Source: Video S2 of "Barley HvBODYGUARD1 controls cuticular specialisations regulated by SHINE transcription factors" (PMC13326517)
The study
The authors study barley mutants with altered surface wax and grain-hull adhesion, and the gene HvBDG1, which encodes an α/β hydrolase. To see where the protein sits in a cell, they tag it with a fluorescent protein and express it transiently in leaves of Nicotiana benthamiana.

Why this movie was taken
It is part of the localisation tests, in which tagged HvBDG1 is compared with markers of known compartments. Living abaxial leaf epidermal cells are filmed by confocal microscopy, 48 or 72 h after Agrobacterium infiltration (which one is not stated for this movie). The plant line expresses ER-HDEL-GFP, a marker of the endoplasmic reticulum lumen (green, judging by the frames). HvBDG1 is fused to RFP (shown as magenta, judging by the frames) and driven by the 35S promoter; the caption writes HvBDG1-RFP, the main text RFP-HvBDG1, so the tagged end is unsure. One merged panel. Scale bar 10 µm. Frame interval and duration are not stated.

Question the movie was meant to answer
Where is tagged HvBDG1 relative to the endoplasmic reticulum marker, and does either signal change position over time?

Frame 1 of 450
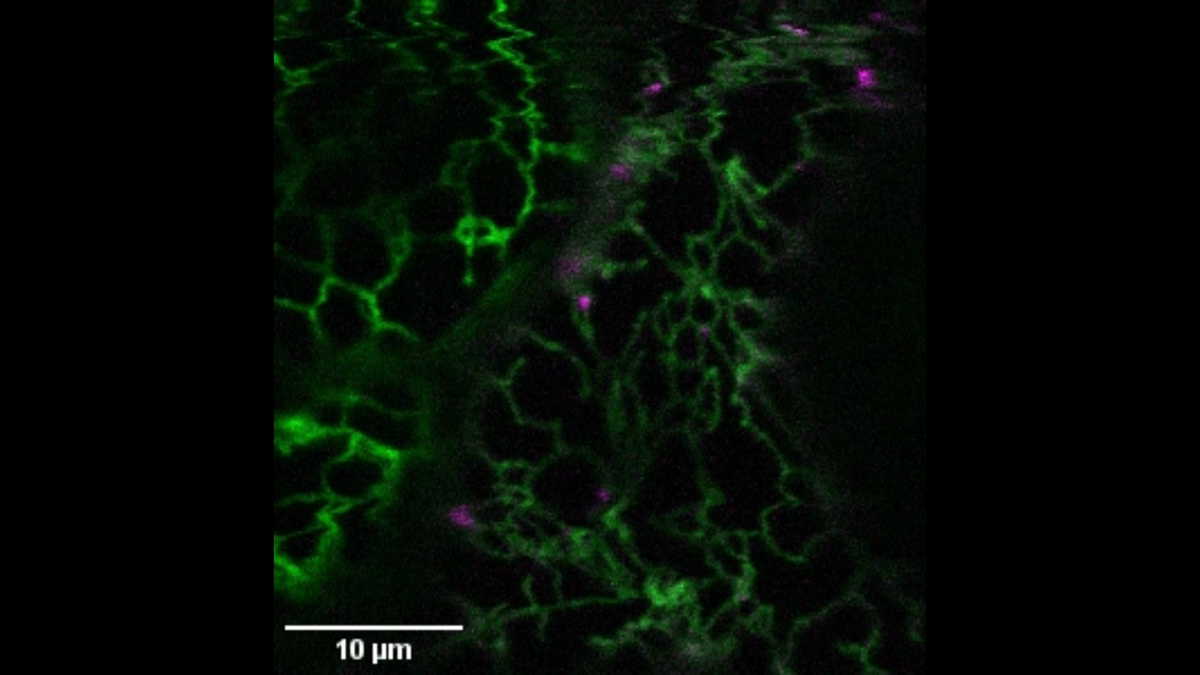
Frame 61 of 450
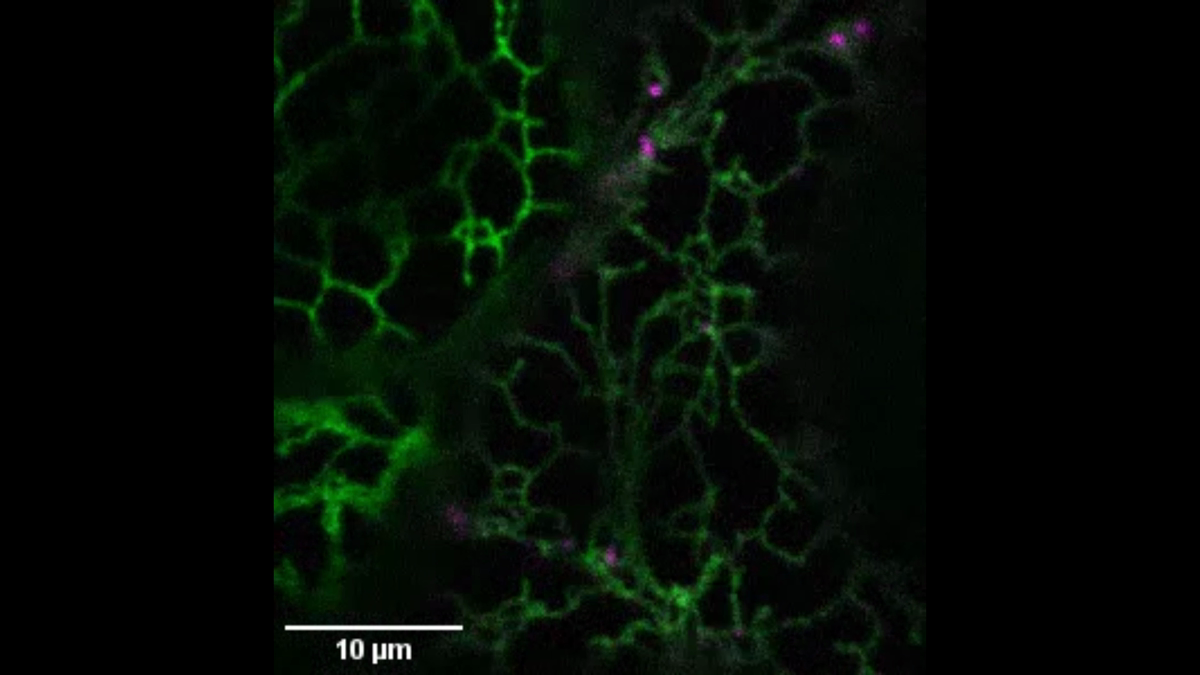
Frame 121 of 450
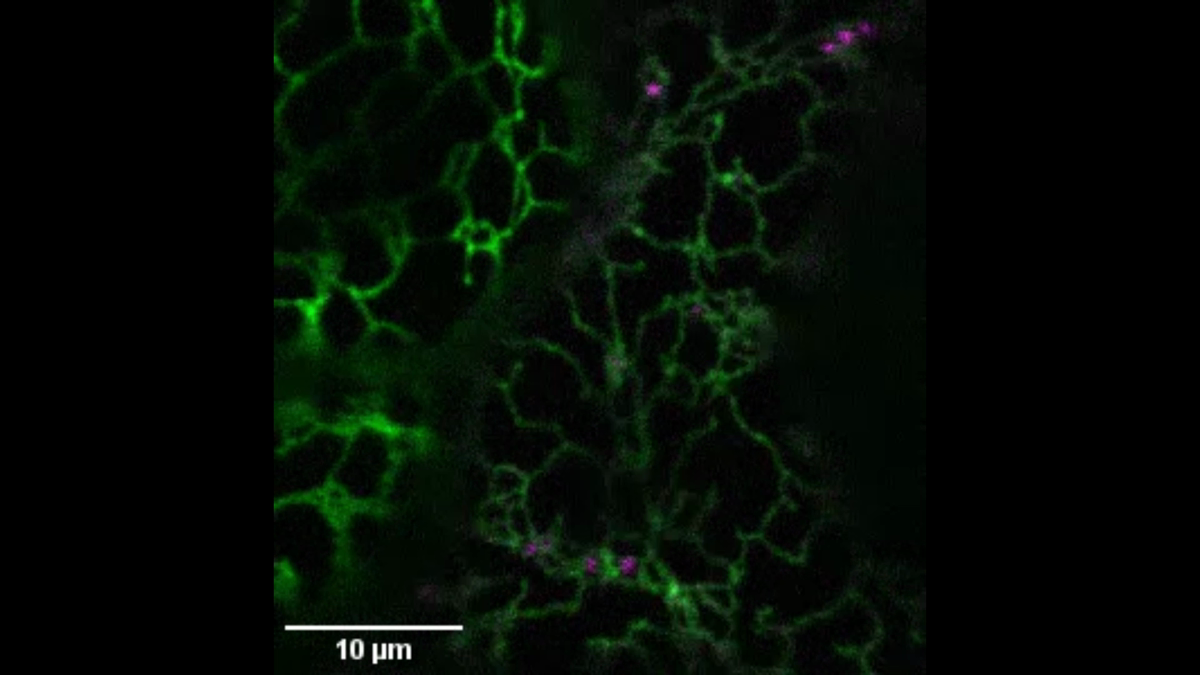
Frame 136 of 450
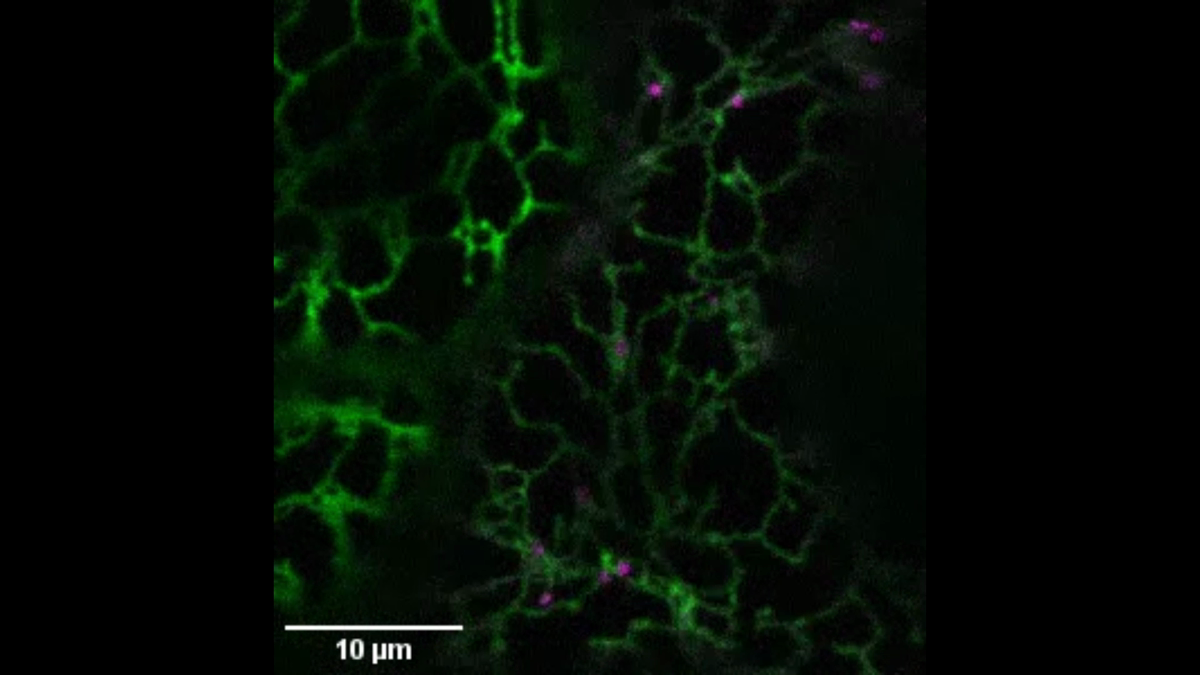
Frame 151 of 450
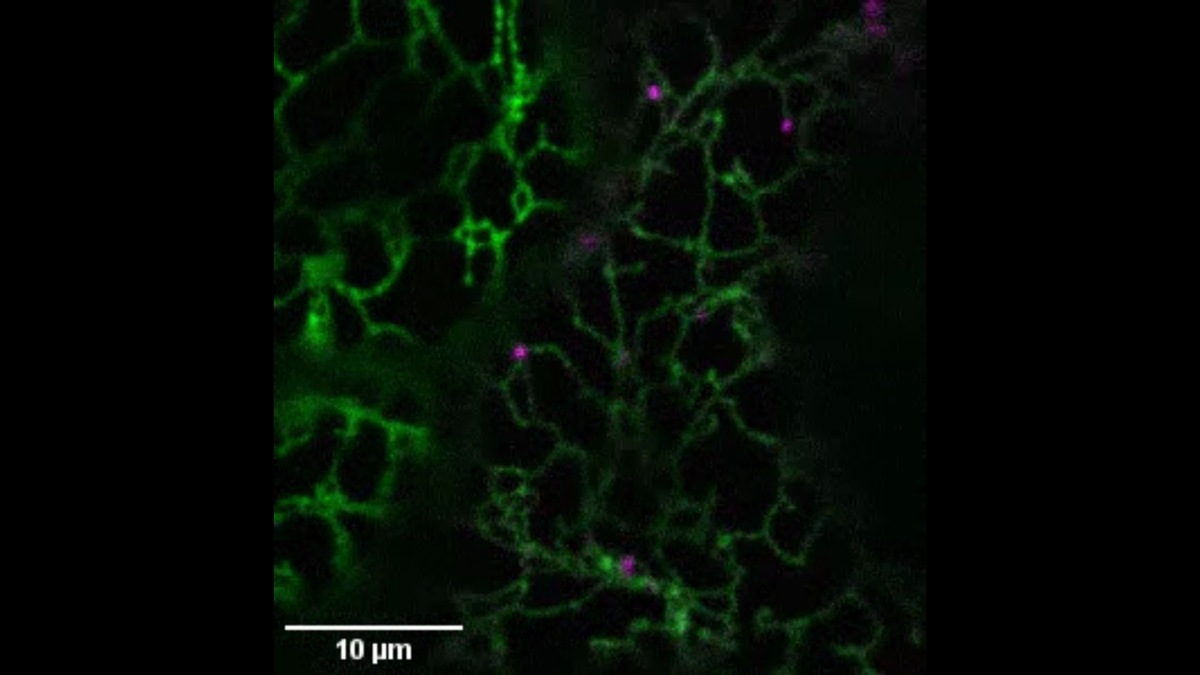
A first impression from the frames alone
Long-parked HvBDG1-RFP bodies lie mainly at the cell margin, while interior bodies turn over. Seen: the upper-loop body stays within about 1 µm throughout. A dim, blurred body at the lower-left margin keeps its place in the sampled images from frame 1 to about 101. A similar mid-border body holds still for long stretches (1-63, about 217-313). Interior bodies, on the central strands and in the upper polygon, mostly move or vanish within one or two distinct images, though the lower mesh also keeps a body late on (about 361-439). Inference: mobility may depend on position, with marginal bodies held at the cell edge or outside the streaming cytoplasm, or forming a different compartment (for example endosome or prevacuolar) from the mobile Golgi-like ones. Known: plant Golgi bodies alternate between pauses and runs. Weakness: few bodies, one cell, and bodies deeper on the side wall would look blurred and dim.

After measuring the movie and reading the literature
Some protein bodies park, edge effect unproven
In one leaf cell making a tagged barley cuticle protein, one protein-filled body stays parked near the cell edge for the whole movie, but 6 of the 11 bodies that park for five or more images are not at that edge, so the movie only hints, and does not show, that position matters.

What cannot be decided comes first. Whether the cell edge holds HvBDG1 bodies needs many cells, z-stacks, cytoskeletal drugs and markers. There is one cell here, in one plane, with an unknown time step, and Video S1 is a poor test. Cause and compartment are therefore untested.

What is seen: the movie has 30 distinct images, each shown for 15 frames, with very little drift. The body beside the upper loop is present in 30 of 30 images and stays within about 1 µm, with one small shift near frame 196. The lower-left body holds its place in images 1-7 and is then gone. The mid-border 'body' is at least two visits to one site, one of them by a body that first lay about 1.5 µm away.

The claim that parked bodies lie mainly at the margin fails as a count. Of 58 tracks, 11 stay within 0.75 µm for five or more images; 5 are within 2 µm of the left border, two of them at the same site, and 6 are elsewhere. Two lower-mesh bodies, 11-15 µm from that border, park for 8 and 10 images. Conversely, four of nine tracks near the border last three images or fewer.

As a rate, there is a hint of a margin effect that I must report against my reading: 5 of 9 border tracks park, against 6 of 49 others (p=0.008, and p=0.025 without the loop body). It weakens for pauses of seven or more images (p=0.10) and with other cuts, lifetime does not correlate with distance (rho 0.004), and no test was corrected for the choices tried. Detection was equal in both zones. In Video S1 long-lived and brief spots mix along walls, and long-lived ones are more frequent in a surface patch (33 of 147 tracks, against 25 of 271 in the central wall region), though ER junctions may inflate that.

The best explanation is ordinary stop-and-go motion with widely varying pauses, possibly with bodies on the side wall looking parked because they move along the optical axis. The nearest paper opened describes runs and pauses of known organelles in this same tissue; a review describes pausing as common.

The source paper calls the bodies mobile and says that they may move along the ER; I found no mention of parked ones. Its Fig. 2 shows no overlap with Golgi or two endosome markers, which weakens the Golgi-like against endosome split. The Fig. S9 image could not be opened. What is left is small: HvBDG1 bodies can pause for long times, and a possible edge preference deserves a proper test.

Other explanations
1. Edge anchoring, or exclusion from streaming. For: 5/9 against 6/49 parked, p=0.008; the longest pause is at the edge. Against: 6 of 11 parked tracks are elsewhere; four of 9 border tracks last 1-3 images; rho 0.004; fails for pauses >=7 images (p=0.10). Needed tests (many cells, z-stacks, drugs) cannot be run on these files. Likely 0.15.

2. Geometry: on the side wall, movement along the optical axis and thin cytoplasm make bodies look parked, dim and blurred. For: the mid-border and lower-left spots are dim and lie in out-of-focus haze. Against: the loop body is sharp. Needs z-stacks. Likely 0.2.

3. Parked and mobile bodies are different compartments (endosome or prevacuolar against Golgi-like). Untested: no marker in this movie. Against: in the paper the bodies do not co-localise with ST-YFP, Ara6 or Ara7, though other endosomes stay open and the paper did not sort bodies by mobility. Likely 0.05.

4. Replacement at a favoured site: unlikely for the loop body, present in 30 of 30 images; the mid-border site is in fact visited more than once. Movement between images cannot be seen.

5. Artefact: 15 repeated frames per image inflate residence counted in frames, but not in images; drift is too small to matter.

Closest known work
Nearest opened: PMC13680970 (passages). It tracks mitochondria, peroxisomes and Golgi in N. benthamiana leaf epidermis, splits motion into runs and 'wiggling' pauses, and lengthens pauses by anchoring mitochondria to cortical microtubules. Same: tissue, paused and running bodies together. Different: known organelles; no analysis by distance from the cell edge in the passages read. Left as new: only that HvBDG1 bodies, of unknown identity, also pause, one of them for a whole movie.

PMC3402901 (passages): review of Golgi stop-and-go; pausing at microtubules described as common to several organelles; static cortical against streaming inner ER. Different: no HvBDG1.

PMC5853478 (passages): ER-Golgi tethering in leaf epidermis. Different: HvBDG1 bodies lack the Golgi marker.

PMC13012880: opened, the searched terms gave no match.

PMC59480 (Nebenführ 1999): not in the open collection, known only from citations in checks.

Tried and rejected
A first detection threshold was too low (about 65-100 spots per image, mostly ER) and was replaced by a higher one plus a magenta/green ratio. Right-hand margin: 3 tracks within 2 µm (lifetimes 3, 1, 1); within 3 µm, 9 tracks, one of 18 images and the rest 1-3; too few, and that edge is partly a focal limit. Link limits of 0.7 and 2.0 µm gave p=0.08 and 0.09. My earlier statement that the margin excess vanishes without the loop body was too strong: it holds for lifetime but not for the rate of pauses >=5 images. Speeds in µm/s were not attempted because the time step is unknown.

